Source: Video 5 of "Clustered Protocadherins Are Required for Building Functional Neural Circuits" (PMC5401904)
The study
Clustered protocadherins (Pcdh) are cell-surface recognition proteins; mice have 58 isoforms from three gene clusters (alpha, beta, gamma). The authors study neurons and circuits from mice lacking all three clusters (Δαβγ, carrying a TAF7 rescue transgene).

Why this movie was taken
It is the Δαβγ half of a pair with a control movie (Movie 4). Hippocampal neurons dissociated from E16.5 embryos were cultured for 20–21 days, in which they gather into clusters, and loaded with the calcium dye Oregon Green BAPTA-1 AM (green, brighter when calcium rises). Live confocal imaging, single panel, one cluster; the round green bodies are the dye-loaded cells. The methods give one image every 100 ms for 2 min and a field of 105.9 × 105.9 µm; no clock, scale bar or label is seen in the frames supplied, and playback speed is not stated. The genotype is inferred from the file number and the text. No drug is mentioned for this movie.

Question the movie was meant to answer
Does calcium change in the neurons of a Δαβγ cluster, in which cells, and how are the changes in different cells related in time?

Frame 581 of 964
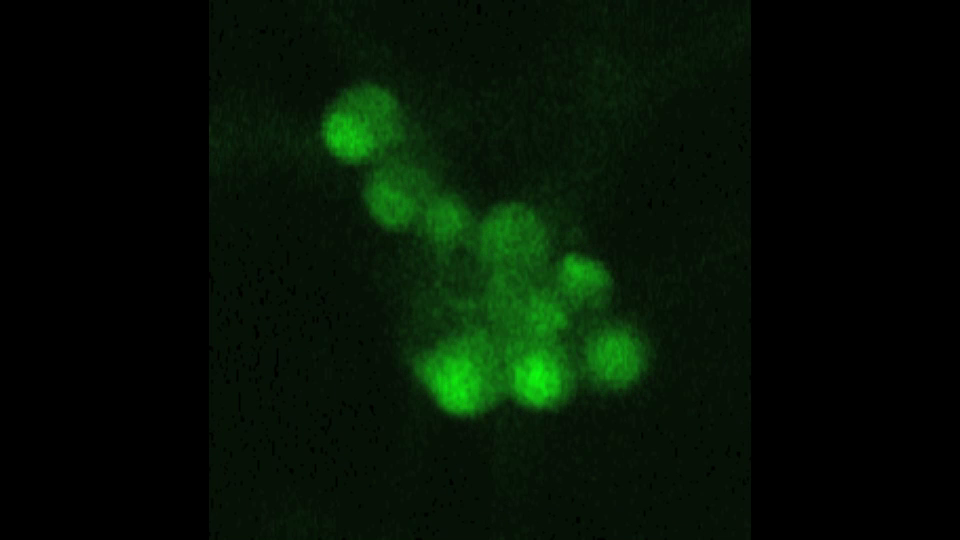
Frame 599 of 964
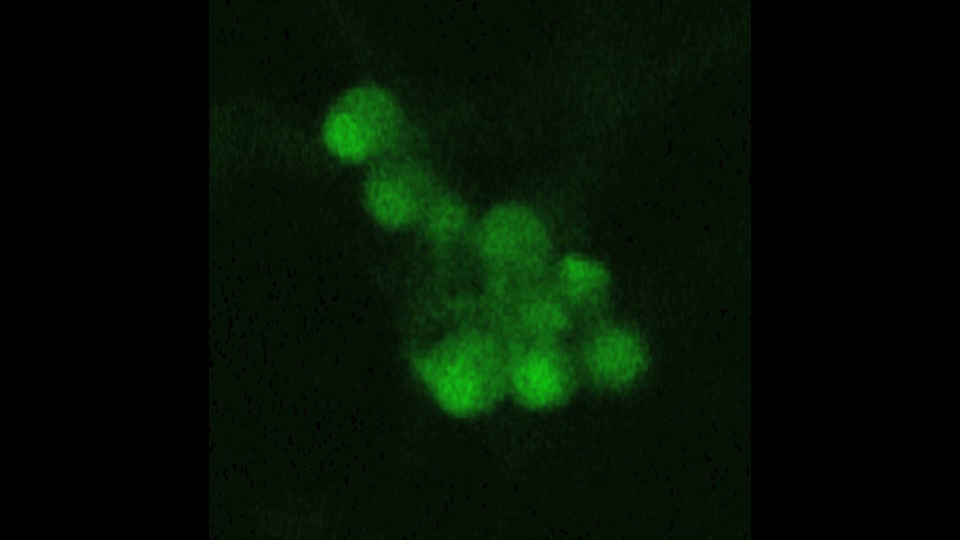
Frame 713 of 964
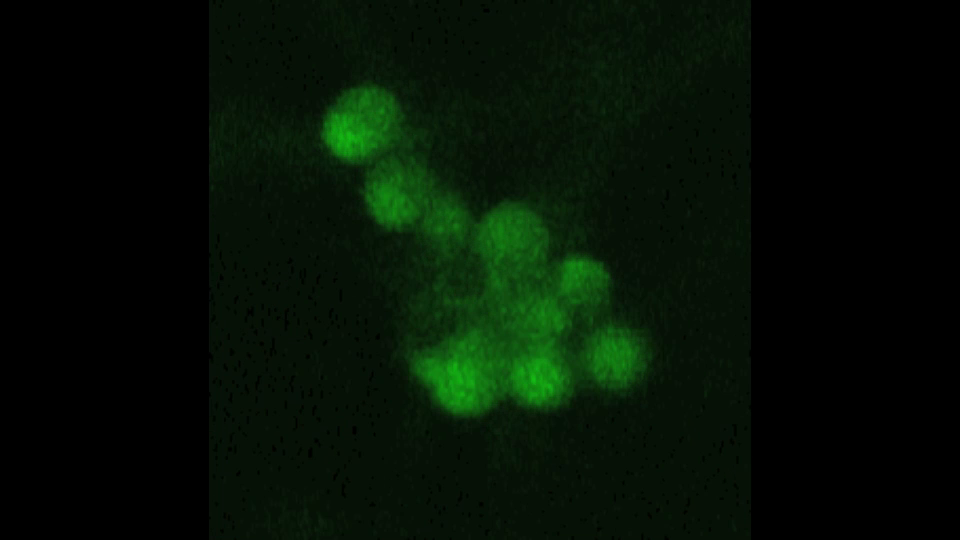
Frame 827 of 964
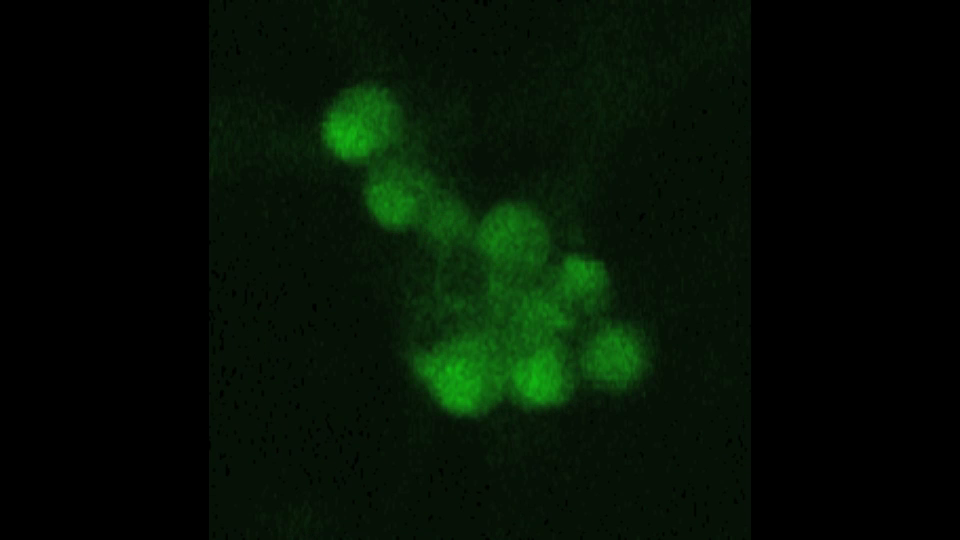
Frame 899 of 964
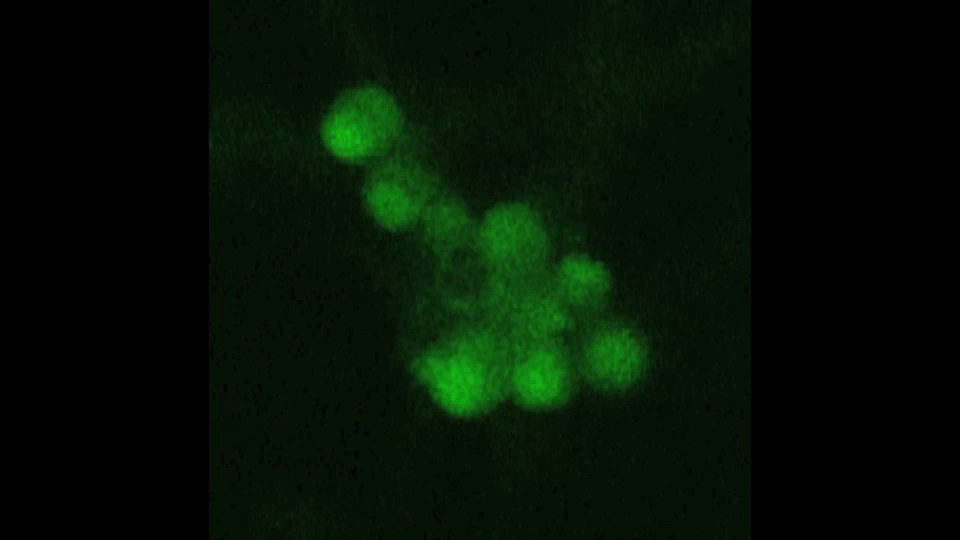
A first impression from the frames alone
A non-touching pair fires together between bursts while the neurons beside it stay silent. Seen (notes 14 and 15): at frame 691 the middle soma jumps by about a third and the small chain neuron rises by about a tenth in the same frame. The pairing repeats near frame 767, where the chain neuron rises about 15 percent. The basal neurons, which lie closer to the middle soma, do not rise either time. Inference: the cluster may contain a selectively linked sub-circuit inside the network that bursts as a whole, so coupling does not follow simple proximity. In neurons lacking clustered protocadherins this is interesting because these proteins are thought to shape partner choice. A neurite of the middle soma passing under the small chain neuron could produce the same signal without a second cell firing.

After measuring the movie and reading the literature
Two separated neurons fire together between bursts
In one clump of mouse neurons lacking clustered protocadherins, two cells about 27 micrometres apart brightened together at both small events seen in the movie, but the paper's own figure already plots this and shows that one of them also fires without the other in two of five such events.

What is not known comes first: nobody stimulated, patched or blocked this pair, so what joins the two cells is untested.

Neurons in this mutant clump mostly fire all together. In both smaller moments of the movie, frames 691 and 767, the middle cell and a small cell in the chain brighten in the same decoded step. The middle soma jumps about 40 %; the chain cell reaches about 20 %, or 9-15 % on average once a ring of surrounding haze is subtracted, still six to ten times the noise. Both basal neurons, 12 and 19 micrometres from the middle soma, stay flat, while the chain cell is 27 micrometres away. The silence is not perfect: at 691 the end and top cells and some neuropil rise faintly.

The first reader feared a neurite of the middle cell running beneath the chain cell. The pixels that follow the middle soma form a disc about 8 micrometres wide there, with no thread leading to it. Scattered light has faded to about one grey level at that distance, against 11.5 in the chain cell. The chain cell also decays later, but it does so in the bursts too; only at 767 is the delay larger than usual. Shape, and the solo events below, carry the argument.

The source paper plots this. Figure 4B is the same recording, with both cells circled. Burst times place the two events at 1.41 and 1.50 minutes, where blue and magenta rise together. The full two minutes adds a third joint event at 0.47 minutes and two middle-cell events, at 0.05 and 0.62 minutes, without the chain cell. A passing neurite should light up every time. The count also shows that any link is unreliable: three of five.

The middle cell may excite the chain cell, or both may follow an unseen neuron; the movie cannot tell. The paper's blockers, applied to other clusters, point to glutamatergic synapses.

A protocadherin reading is not supported. It rests on one pair in one cluster. Figure 5A already counts two-neuron events, and they are commoner in controls. Control Movie 4 has subset events too, three of its ten two-cell events between regions 29-59 micrometres apart. Cortical neurons lacking all clustered protocadherins have been recorded as connected pairs (PMC5133762). Soma distance is a poor guide to wiring in culture (established knowledge).

The observation is sound, two active cells is the best reading, and a selective sub-circuit is only suggested. It is already plotted, so interest is low.

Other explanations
1) Shared unseen driver (cell outside the plane or field). For: clusters are wired together by axons; faint diffuse rise at 691. Against: middle cell alone in 2 of 5 events, which needs unequal drive. About 48 %.
2) Neurite of the middle soma under the chain cell. For: exact synchrony; 20-40 % of the rise is local haze; slower decay is not decisive, as bursts show it too. Against: 8 um blob filling the soma, no thread; absent in 2 of 5 middle-cell events in Fig 4B; 767 decay exceeds the burst difference. About 9 %.
3) Scatter or bleed-through. Against: 0.94 grey levels at that distance against 11.5; nearer basal cells flat. Under 2 %.
4) Movement, focus, display artefact. Against: shift at most 0.15 px; flat background and neighbours. Under 1 %.
5) Chance coincidence. About 1e-5 to 3e-4 by rough estimate. Under 1 %.
6) Protocadherin-independent selective partner choice (a reading of the cause, not exclusive of a direct link). Not tested: one pair, one cluster; control clusters have more two-neuron events.

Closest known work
PMC5401904 (source, opened): nearest. Same cells and events plotted in Fig 4B, two-neuron events counted in Fig 5A. Left as new: only the remark that this pair is separated and that 3 of 5 middle-cell events recruit the chain cell.
PMC5133762 (opened in passages): paired recordings between cortical neurons lacking all clustered protocadherins show one-way and reciprocal connections; differs in being layer 4 slices with electrophysiology.
PMC10932546 (opened in passages): loss of gamma-protocadherins raises local connection probability; neocortex, only gamma removed.
PMC6214252 (opened in passages): functional connectivity of bursting cultures by photostimulation; not about protocadherins.
PMC4154651 (abstract only): activity between clusters of cultured neurons; the unit is the cluster.

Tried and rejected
Against my reading: 2 of 5 middle-cell events without the partner; z about 3 rises in end and top cells and gaps at 691; 20-40 % of the chain-cell rise lost with ring subtraction; the slow chain-cell decay also appears in bursts, so the earlier kinetic argument holds only at 767. At 791, during the left basal neuron's own event, the top cell also rises 3 % (z 3.7) while the chain cell falls 5 % on the tail of 767, so that control is imperfect.
Scaling the middle-cell trace onto the chain cell fits poorly (chi2 41 and 46 for 20 degrees of freedom), but different cell kinetics alone could do this.
Windows at 605 and 893 are contaminated by burst decay or onset and were not used. The frame-157 map was mis-timed and discarded. The first Movie 4 peak search missed visible peaks; a second was used, on 223 image frames with an uncertain time base. Fig 4B was read by eye, not digitised.

